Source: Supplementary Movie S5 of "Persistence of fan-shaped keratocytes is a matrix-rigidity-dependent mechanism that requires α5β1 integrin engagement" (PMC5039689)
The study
The authors culture keratocytes, fast-crawling epithelial cells from the scales of the cichlid Hypsophrys nicaraguensis, on substrates of different stiffness and protein coating, and measure cell shape, migration and adhesion.

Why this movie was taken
It tests the role of specific adhesion through integrins. Cells sit on a stiff substrate (glass, about 70 GPa) coated with poly-L-lysine, a coating that does not allow specific integrin engagement. Fibronectin, an integrin ligand, is added to the culture medium at t = 150 s. Single grey panel of live cells, apparently transmitted light (the paper uses DIC for live imaging); no fluorescent marker is mentioned. Scale bar 20 µm. The printed clock (h:mm:ss) runs from 0:00:00 to 0:11:49, about 2 s per distinct frame. Unsure: the caption gives a total of 33 min 15 s and mentions several cells, so the file may be an excerpt or differ from the caption.

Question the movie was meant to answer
Does adding fibronectin to the medium affect the shape or position of a keratocyte on poly-L-lysine, and if so, when?

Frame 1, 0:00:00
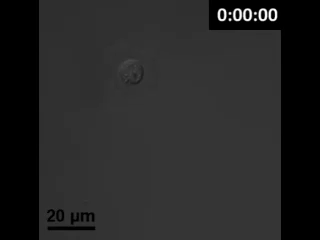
A fish keratocyte crawls by coupling two machines: a broad, thin lamellipodium, where actin polymerises in a branched network against the front membrane, and a myosin II contractile system that gathers actin toward the rear and sides of the cell body. On adhesive surfaces, integrins bind ligand outside and link through talin and related proteins to actin inside, so that polymerisation pushes the membrane forward instead of the network simply slipping backward. In other work, keratocytes on weakly adhesive surfaces are small, round and slower, with fast inward actin flow and myosin in a ring around the body, whereas moderate adhesion gives fast, fan-shaped cells with myosin at the rear [PMC3086868].

Here the integrin clutch should be largely missing. Poly-L-lysine holds the negatively charged cell surface electrostatically but offers integrins no specific ligand; glass stiffness is not limiting. Fibronectin, due at 150 s, tests whether supplying the ligand is enough to change shape and movement.

At the start the keratocyte shows a compact, granular body about 11 µm across, probably nucleus and organelles, inside a very faint, incomplete halo that is probably a thin lamella. It is therefore probably already spread, although compression hides the halo's edge. One frame cannot show whether the cell is stationary, or whether it is healthy and able to respond.

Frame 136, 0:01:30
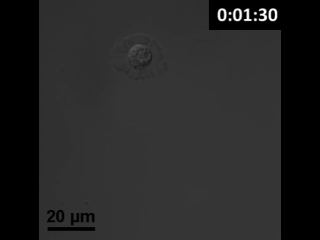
The keratocyte is spread, and it moves before any fibronectin is due. A thin, ruffled lamella surrounds the whole cell body, giving a fried-egg outline roughly 20-25 µm across, and it is already resolved within the first second or two.

The body and its lamella shift together by about 7 µm in 90 s, at a fairly even 4-6 µm per minute, while a speck on the glass stays put, so this is not stage drift. A side lobe pushes out and then draws in, leaving the cell rounder. Electrostatic attachment therefore appears to give some traction, though passive sliding of a weakly held cell is not excluded. With lamella on all sides, actin probably pushes and slips around the whole perimeter, and myosin has not gathered a stable rear. Radial creases in the lamella fit uneven, weak anchorage. This wandering is the baseline for judging fibronectin.

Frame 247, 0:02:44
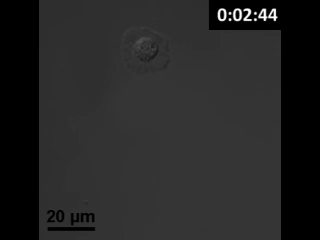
The keratocyte keeps creeping in the same general direction, but more slowly, and it shows no clear response yet to fibronectin, which was due only about 14 s before this frame. Its body advances about 4 µm in 74 s, roughly 3 µm per minute, against nearly 5 in the first 90 s, and the pace does not change when the addition is due.

The lamella reorganises along this path: it extends about 3 µm on the leading side, while the opposite flank draws in by up to about 5 µm, leaving the cell more compact, about 20-24 µm across. Most of this withdrawal precedes the time fibronectin was due. Actin assembly probably outpaces inward flow at the front, with contraction or simple peeling at the rear, but a skirt remains all around, so polarity is weak.

Added fibronectin must mix, reach the cell and probably adsorb to the poly-L-lysine before integrins can grip it. A delay is therefore expected, and the absence of change at 14 s says little.

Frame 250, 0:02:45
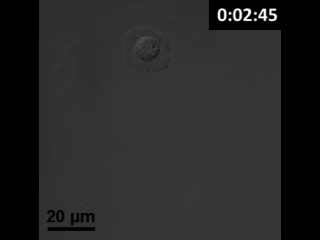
The keratocyte shows no resolvable response in this one-second step, about 15 s after fibronectin was due. It keeps the same rounded body and all-round lamella, about 20 µm across, with no new front or distinct retracting rear. The body appears displaced by roughly half a micrometre, but a speck on the glass shows a similar apparent shift, so I would not read this as a burst of crawling. The fainter lamellar creases are no evidence of flattening either, because fine detail is lost across this frame.

At the earlier pace of about 3 µm per minute, the cell would advance only about 0.05 µm in a second, too little to see here. The interval therefore cannot tell whether integrins have begun to bind fibronectin. Any early engagement would be molecular and hidden in this unlabelled view, until it changed protrusion, spreading or traction over a longer time.

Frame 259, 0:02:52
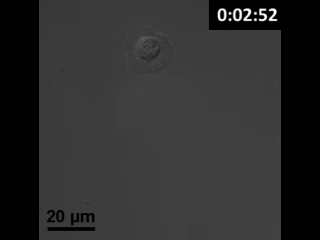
The keratocyte itself barely changes, about 22 s after fibronectin was due; the clear event is in its surroundings, because the whole field brightens abruptly by about a fifth in the last two seconds. Brightness had been constant until now, so stray light from someone reaching the dish is a likely cause, and fibronectin may be going in only about now. In a companion movie of this study, the view is likewise interrupted at the moment fibronectin is stated to be added.

The body moves no more than about half a micrometre. With the new light, the lamella's shaded margin turns into a pale outline around much of the cell, and the flank facing away from the specks appears up to 1 µm wider, with a faint outer margin beyond an inner contour. This could be local spreading, if integrins begin to hold newly adsorbed fibronectin and actin assembly outpaces inward flow. But the margin changes in the same step as the light, and 1 µm in 2 s is very fast even for keratocyte protrusion, so a thin edge made visible is likelier. Persistence and further widening would favour spreading.

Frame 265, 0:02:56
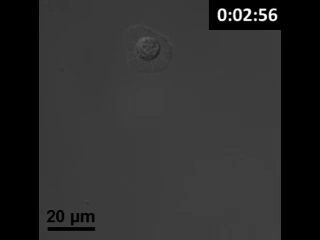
The keratocyte does not spread further while the field stays bright. The lamella on the flank facing away from the specks gains no width, and its separate outer margin fades into a single, slightly irregular edge at or just inside its former position. This supports a thin edge briefly made visible by the changed light over a fibronectin response, though a ruffle settling or a short protrusion that slipped back is also possible.

The cell body stays put within about half a micrometre, and the lamella still surrounds it at roughly 20 µm across, with no distinct front or rear. Radial creases beneath the body show again, so its anchorage probably remains uneven. Actin assembly and inward flow are probably still near balance around the edge. It is about 26 s since fibronectin was due, and less if the brightening marks its addition; integrins may already be binding it, but any grip has not yet changed the cell's shape or position.

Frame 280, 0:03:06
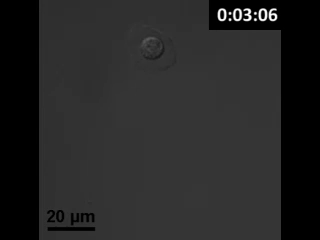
The keratocyte still shows no clear response to fibronectin about 36 s after it was due: it neither spreads further nor starts to crawl. In the last few seconds the cell appears to jump 1-2 µm, but a speck on the glass shifts the same way by most of that distance, so this is largely movement of the view. Relative to the speck, the body moves by no more than about half a micrometre over ten seconds, which its earlier creep alone could produce.

The field then drops back to exactly its former brightness, so the bright spell lasted about 15 s and was an outside disturbance, probably handling of the dish during the addition. The lamella still surrounds the body at roughly 20 µm across. Its margin looks more scalloped for a few seconds on the flank facing away from the speck, then smoother as fine detail fades. This is at most small ruffling, probably where actin pushes against a poorly anchored edge, and it brings no net gain in area.

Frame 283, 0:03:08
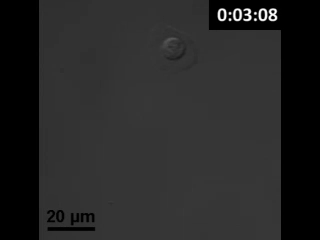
The keratocyte neither crawls nor spreads in these two seconds, about 38 s after fibronectin was due. Its apparent 9 µm jump is movement of the view: a speck on the glass shifts by the same distance in nearly the same direction, leaving the body in place relative to it within about half a micrometre. Real movement of that size would mean over 250 µm per minute, far beyond keratocyte crawling. Coming straight after the bright spell, the jolt fits the dish being knocked as fibronectin is added by hand or the stage is resettled, so exposure may have begun nearer 2:52-3:08 than 2:30.

The lamella travels with the body and keeps its rounded, all-round outline about 20 µm across, so no new front or contracting rear has formed. The body's granules look smoother, but motion, focus or compression could explain that. The cell keeps its place on the glass through the jolt, so its attachment, probably still largely electrostatic, holds it at least against this disturbance. That does not show that integrins have engaged; a response would need sustained spreading or movement relative to the speck.

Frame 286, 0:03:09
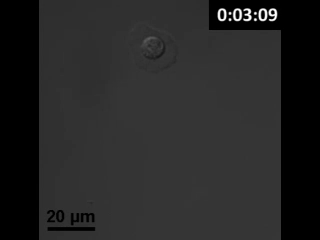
The keratocyte stays where it was on the glass and does not respond visibly about 39 s after fibronectin was due. It appears to jump nearly 9 µm, but the speck shifts by the same amount in the same direction, so the view has moved again and the body's position relative to the speck is unchanged within about half a micrometre.

The lamella still surrounds the body at about 20-21 µm across, with the body near its centre, so the cell has neither gained resolvable area nor broken symmetry into a front and a rear. Its margin now looks sharper and finely scalloped, and the body's granules are distinct again. That return of detail supports focus or compression as the reason they looked smooth a second ago, and it argues against reading the clearer edge as new protrusion. The scalloping probably reflects patchy anchorage or small ruffles. Integrin binding could be under way, but it has not yet visibly changed the cell's shape or traction.

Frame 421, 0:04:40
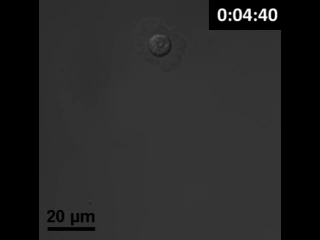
The keratocyte is creeping and reshaping its lamella, but it is not yet polarised, about 130 s after fibronectin was due. Its body advances roughly 3 µm away from the speck, averaging 2 µm per minute. It nearly stops around 3:50-4:10, below about 1 µm per minute, then regains 3-4. That is no faster than before the addition was due, so the motion alone is not evidence of integrin grip.

The lamella follows through uneven local exchange: its margin moves outward on the side facing away from the speck and draws in on part of the opposite flank. It remains all around the body, changing from nearly round to lobed and notched, most obviously in the last 15 s. Actin assembly is probably winning over inward flow in some sectors and losing in others, as expected with patchy anchorage. The cell is at most about 1 µm longer than before and covers much the same area, so it has not spread. Early, uneven fibronectin binding could contribute, though similar remodelling preceded the addition; persistent enlargement or faster movement would separate the two.

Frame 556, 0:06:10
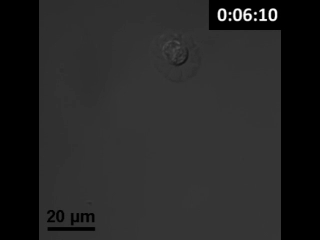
The keratocyte makes a first, short-lived attempt at polarity and then re-aims, about 220 s after fibronectin was due. From about 5:00 to 5:25 its body moves near 7 µm per minute, slightly above its pace before the addition. The lamella then stretches across this path, about 25 µm by 18 µm at 5:20, while the trailing skirt is notched and drawn in close to the body with short ridges. This resembles a crude front and rear, probably from actin holding at the front while contraction or peeling clears the back.

It does not last. By about 5:30 the body slows to 4-5 µm per minute and turns by roughly 50°. Along the new course a lobe extends and rounds out into a lamella about 7 µm deep, while the opposite skirt shrinks from about 7 to 3-4 µm. Overall the body covers 7-8 µm, near 5 µm per minute.

At 6:10 the lamella again encircles the body at about 21-23 µm, so there is a weak front and rear but no clear net spreading. Integrin grip on adsorbed fibronectin could favour this asymmetry, but the cell's earlier wandering makes spontaneous reorientation equally plausible; a sustained crescent would favour fibronectin.

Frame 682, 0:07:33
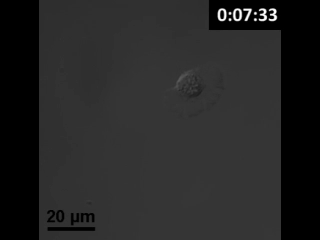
The keratocyte has broken symmetry and now crawls persistently as a crescent, about 300 s after fibronectin was due. After a slower first 14 s, its body holds one course at roughly 10-13 µm per minute, covering nearly 15 µm while the specks stay put. That is about twice its average pace in the first 90 s before the addition.

The order is informative: the lamella first becomes ragged and lobed, then by about 6:52 the rear skirt collapses into short ridges, probably where it peels off the glass, and by 7:33 the body itself forms the rear. The front stays about 7 µm deep and becomes a fan roughly 27 µm wide.

Probably, integrins gripping adsorbed fibronectin now restrain inward actin flow, so polymerisation drives the front while myosin contraction clears and holds the rear. This sustained crescent makes fibronectin likelier than the spontaneous reorientation I had weighed equally, though one cell without an untreated control cannot exclude delayed spontaneous polarisation.

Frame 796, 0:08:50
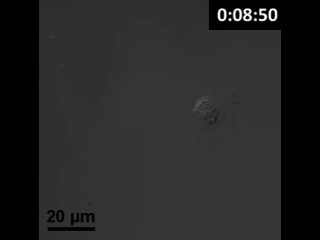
The keratocyte sustains its crawling, so polarity now looks like a stable state rather than a passing turn, about 380 s after fibronectin was due. Its body advances roughly 13 µm in 77 s on a nearly constant course while the speck on the glass stays put. The pace is uneven: it eases to about 9 µm per minute until roughly 8:30, then rises to about 13 in the last 20 s.

The fan keeps its width of about 26-29 µm and remains roughly 7-8 µm deep ahead of the body, so protrusion and rear retraction are nearly balanced. The front ruffles and notches until about 8:12, then becomes a smoother arc, perhaps as adhesion grows more even, though its faintness limits that reading.

The body changes from round to narrower and elongated along the direction of travel, mostly after 8:12. Probably the actin network pulls it forward while residual rear attachment resists; rolling, seen in other keratocytes as their stress fibres rotate [PMC6050267], or flattening is also possible. This persistence strengthens the integrin explanation but does not exclude spontaneous polarisation.

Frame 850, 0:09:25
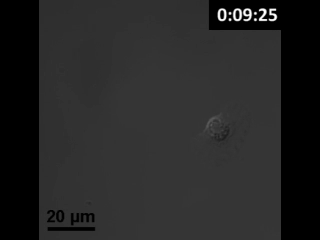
The keratocyte crawls at the faster pace it has just gained while keeping its polarity, about 415 s after fibronectin was due. Its body advances roughly 9 µm in 35 s, near 15 µm per minute, with no single burst while a speck on the glass stays put. The recent rise was therefore not a momentary lurch.

The faint fan edge advances by a similar distance and keeps its size, around 26-30 µm wide, so the whole cell is translocating, with front assembly and rear withdrawal still balanced. The overall course is unchanged.

The elongated body rounds up again, from about 13 to 11 µm long, as its rear catches up with its front. That fits residual rear attachment giving way under myosin contraction, though rolling remains possible. Short ridges still flank the rear, probably remaining edge attachments. The sustained speed suits an integrin-engaged actin network, but spontaneous polarisation would also persist.

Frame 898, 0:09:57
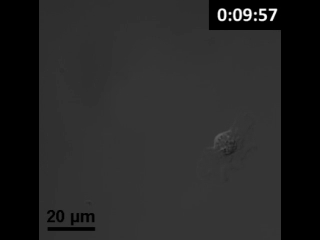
The keratocyte keeps crawling as a polarised cell but begins to turn, about 447 s after fibronectin was due. Its body advances roughly 7 µm in 32 s, near 13 µm per minute, while the specks stay put; the small drop in pace is within what I can measure. The course holds until about 9:40, then bends by 20° or more toward the side of the fan's larger lobe.

The fan moves along but becomes more wing-like: rounded lobes stand out on both sides of the body, and the front between them turns ragged by 9:57. It spans about 30 µm or slightly more, though clearer edges may exaggerate the gain. Protrusion is probably uneven along the front, with actin gaining better grip in some sectors, which could also steer the cell, while myosin contraction keeps the rear narrow at the body.

The body stays round but its interior rearranges: a ring-like structure near the rear gives way to granules throughout. This would fit the cell-body rolling described in other keratocytes [PMC6050267], though a focus change is equally possible. Sustained polarity remains consistent with integrin engagement, without proving it.

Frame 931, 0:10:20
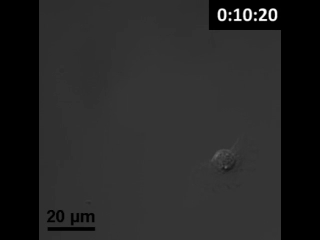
The keratocyte steers through a marked turn while speeding up to about 18 µm per minute, about 470 s after fibronectin was due. Its body covers about 7 µm in 23 s without a burst, and the specks stay put, so this probably exceeds the 13-15 µm per minute seen before. Over the same time its course bends by a further 30° in the direction begun just before 9:57.

The fan stays near 30 µm wide and swings after the new course, but lags: it still slants across the path, with one wing leading and the other trailing. The ragged gap between the lobes largely fills by about 10:09, making a more continuous front, perhaps because actin grips more evenly there, although the edge is very faint.

The rear clears unevenly. The ridge on one side of the body shortens and is almost gone, while on the trailing-wing side a straight strand about 6 µm long becomes prominent, probably a retraction fibre or a tensed rear margin pulled by myosin against a remaining attachment. Drag on that side with freer advance on the other could turn the cell. Such steering fits integrin-based traction, but it would also occur in a cell that had polarised spontaneously.

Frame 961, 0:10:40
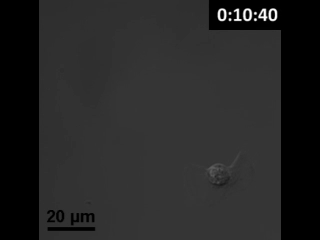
The keratocyte keeps crawling at about 19 µm per minute, covering roughly 6.4 µm in 20 s with no burst while the specks stay put, so its faster pace has now held for over 40 s. The fan advances with the body at an unchanged span near 30 µm, so front assembly and rear withdrawal remain balanced.

The straight strand beside the body corrects my retraction-fibre suggestion: its far end travels forward about as far as the body instead of staying on the glass, and it curves into the wing's rounded tip. It is therefore more likely the wing's tensed rear margin, probably carrying actomyosin bundles that pull between wing and body.

On the opposite side, the body draws level with a wing that had lain farther forward, and a faint rear margin becomes visible there. The two wings now flank the body more evenly, probably under better-balanced rear tension. This looks like mature polarity, but cannot itself show that integrins caused it.

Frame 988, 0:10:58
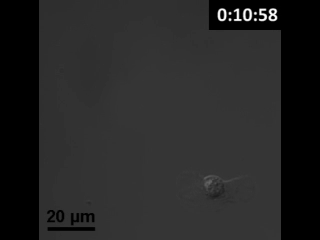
The keratocyte becomes wider and shallower as its trailing wing catches up, about 508 s after fibronectin was due. Its body advances about 5.3 µm in 18 s, averaging 18 µm per minute while the specks stay put, but apparently slows after 10:49, perhaps to 14 µm per minute.

The tensed margin beside the body supplies the main change: its outer end sweeps forward about 8 µm in the first 9 s, far more than the body, then keeps pace with it. The strand thus swings from slanting rearward to lying nearly across the direction of travel. This supports a contractile rear margin over a retraction fibre. Probably the wing's rear attachments let go and myosin tension drew the slack edge in.

The span grows from about 30 to 33 µm while the lamella ahead of the body shortens by roughly 2 µm, with small ruffles along the front. Front assembly may briefly lag the body, although the edge is very faint. The more symmetric, canoe-like shape is typical of steadily crawling keratocytes elsewhere.

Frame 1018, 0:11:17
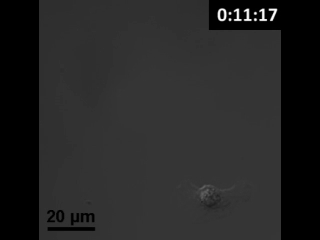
The keratocyte continues at a slightly slower pace and then recovers, keeping its polarity about 527 s after fibronectin was due. Its body advances roughly 4.7 µm in 19 s, averaging near 15 µm per minute while the specks stay put. The first part runs at about 13 µm per minute, before the pace returns to about 17 or more.

The fan keeps its span near 33 µm, and the lamella ahead of the body no longer shortens, so front assembly again matches the body's advance. Ruffles and slanting creases cross the front around 11:08-11:12, probably where poorly gripped actin folds or slips.

The rear margin on the formerly faint side becomes distinct, so tensed arms now curve back from both sides of the body into the wings. This fits a myosin-contracted rear pulled more evenly against both wings, with the body moving slightly ahead of their trailing tips. The course still bends a little toward the end, so balance is incomplete. The state remains compatible with integrin traction, but adds no new test of it.

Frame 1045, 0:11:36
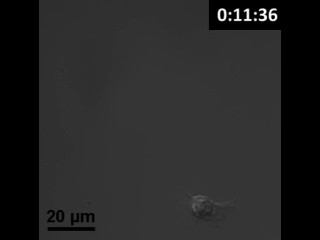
The keratocyte loses the even balance between its wings as one falls behind, tightens and swings in, yet the cell keeps crawling. Its body advances about 5.5 µm in 19 s, near 17 µm per minute and without a clear burst, while the specks stay put, so the recovered pace holds.

The arm on the side the body is veering away from lags first: by 11:26-11:30 it has straightened and slants rearward. Between 11:33 and 11:36 its outer end sweeps forward by roughly 4 µm, leaving the arm nearly transverse and forked at its tip. Probably a lingering wing adhesion resisted myosin tension, then released or slipped.

That wing narrows, and the visible span falls from about 33 to perhaps 25 µm, though the edge is very faint. The symmetric rear described at 11:17 was therefore temporary. Steady body speed through this suggests that traction elsewhere in the front suffices, but does not identify integrins as its source.

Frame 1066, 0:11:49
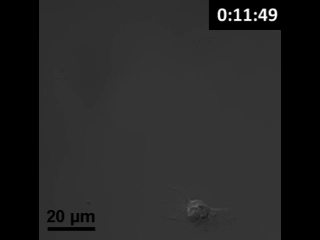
The keratocyte ends the movie still crawling as a polarised cell, about 559 s after fibronectin was due. Its body advances roughly 3 µm in 13 s, near 13 µm per minute and fairly evenly, while the specks stay put; this slowing lies within its earlier fluctuations.

The arm that had swung in loses its fork by about 11:41 and becomes one strand curving into the wing. Probably the last loose rear edge was drawn in by myosin tension. From about 11:45, a faint margin emerges on the opposite side, toward which the cell has been veering, and the visible span returns to about 30 µm. The 25 µm I gave at 11:36 may thus have missed a faint wing, although renewed protrusion there is possible.

Over the whole movie, the cell did not change at once: a brief asymmetry came nearly three minutes after fibronectin was due, a second one after more than three and a half, and a lasting fan after about five. If the disturbance at 2:52-3:08 marks the addition, each delay is 20-40 s shorter. That sequence suits gradual fibronectin adsorption and integrin engagement, but one cell without an untreated control cannot exclude delayed spontaneous polarisation.

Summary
A keratocyte crawls when actin polymerising at the front is coupled to the substrate, while myosin II contraction withdraws the rear. On poly-L-lysine, attachment is mainly electrostatic, so the integrin link should be weak. For the first 150 s the cell carried a thin lamella all around its body, about 20-25 µm across, and crept at roughly 3-5 µm per minute without a stable front. A bright spell and a jolt of the view at 2:52-3:08 probably mark the addition by hand; the cell did not visibly respond then. It nearly stopped around 4:00, became lobed by 4:40, made a brief crude front and rear at 5:00-5:25, then turned. From about 6:20 it sped up; the rear skirt collapsed around 6:52, and by 7:33 the cell was a fan about 27 µm wide. It stayed polarised to 11:49, at about 9-20 µm per minute, steering continuously after 9:40, with tensed rear margins joining body to wings. Its outlined area rose from about 320 to 400-440 µm², roughly. This matches the change from low to moderate adhesion in other keratocytes, from small, round and slower to larger, fan-shaped and fast [PMC3086868]. Probably, integrins gripping adsorbed fibronectin restrained inward actin flow, but neither molecule was visible.

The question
Partly answered. After the stated addition, the cell changed both shape and position, but late. Frames from 2:44 to 3:09 show no convincing response; the jumps at 3:08 and 3:09 are movement of the view. A transient asymmetry appears at 5:00-5:25, about 150-175 s after fibronectin was due, a second by 6:10, and a persistent fan by 7:33, about 300 s after. From 6:10 to 11:49 the body moved roughly 67 µm, averaging about 12 µm per minute, against about 4 before. Frames 2:56, 6:10 and 10:20 show the contrast. Causation remains open: this is one cell, without an untreated control, and it already moved beforehand. The treatment itself is also uncertain. The caption's 33 min and several cells do not fit this file, but do fit the file labelled Movie S6, whose view goes dark from exactly 2:30. There, radially ruffled cells show smoother, fuller lamellae when the view returns at 2:55, and one becomes a fan by about 9 min while another is still round at 14 min. If that file is the captioned experiment, this one may be a replicate or another treatment.

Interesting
First, the cell crept before fibronectin was due. Electrostatic contact, or ligand the cell secreted or carried over, may give some traction. I am confident of the movement, not its cause. Integrin-blocking antibodies and traction force microscopy on poly-L-lysine-coated gels could separate these.

Second, the cell tried once before it succeeded: at 5:20 it had drawn in its rear and stretched across its path, then lost this and turned, and only the second attempt, with rear collapse around 6:52, led to a mature fan. Polarity may need both rear clearance and enough grip at the front. I am fairly sure of the order, not the cause. Imaging actin flow, myosin II and close contacts after fibronectin or mock addition, with and without blebbistatin, would test it; labelled fibronectin would show whether adsorption sets the delay.

Third, one wing lagged and then swept forward, by about 8 µm near 10:49 and 4 µm near 11:33, while the body kept moving and the course curved away from that wing. Wing adhesions may stick and release, contributing to turning. I am fairly sure of the sweeps, but less of the mechanism, because the edge is faint. Imaging vinculin and myosin, with local laser cutting of the rear margin, would test it.

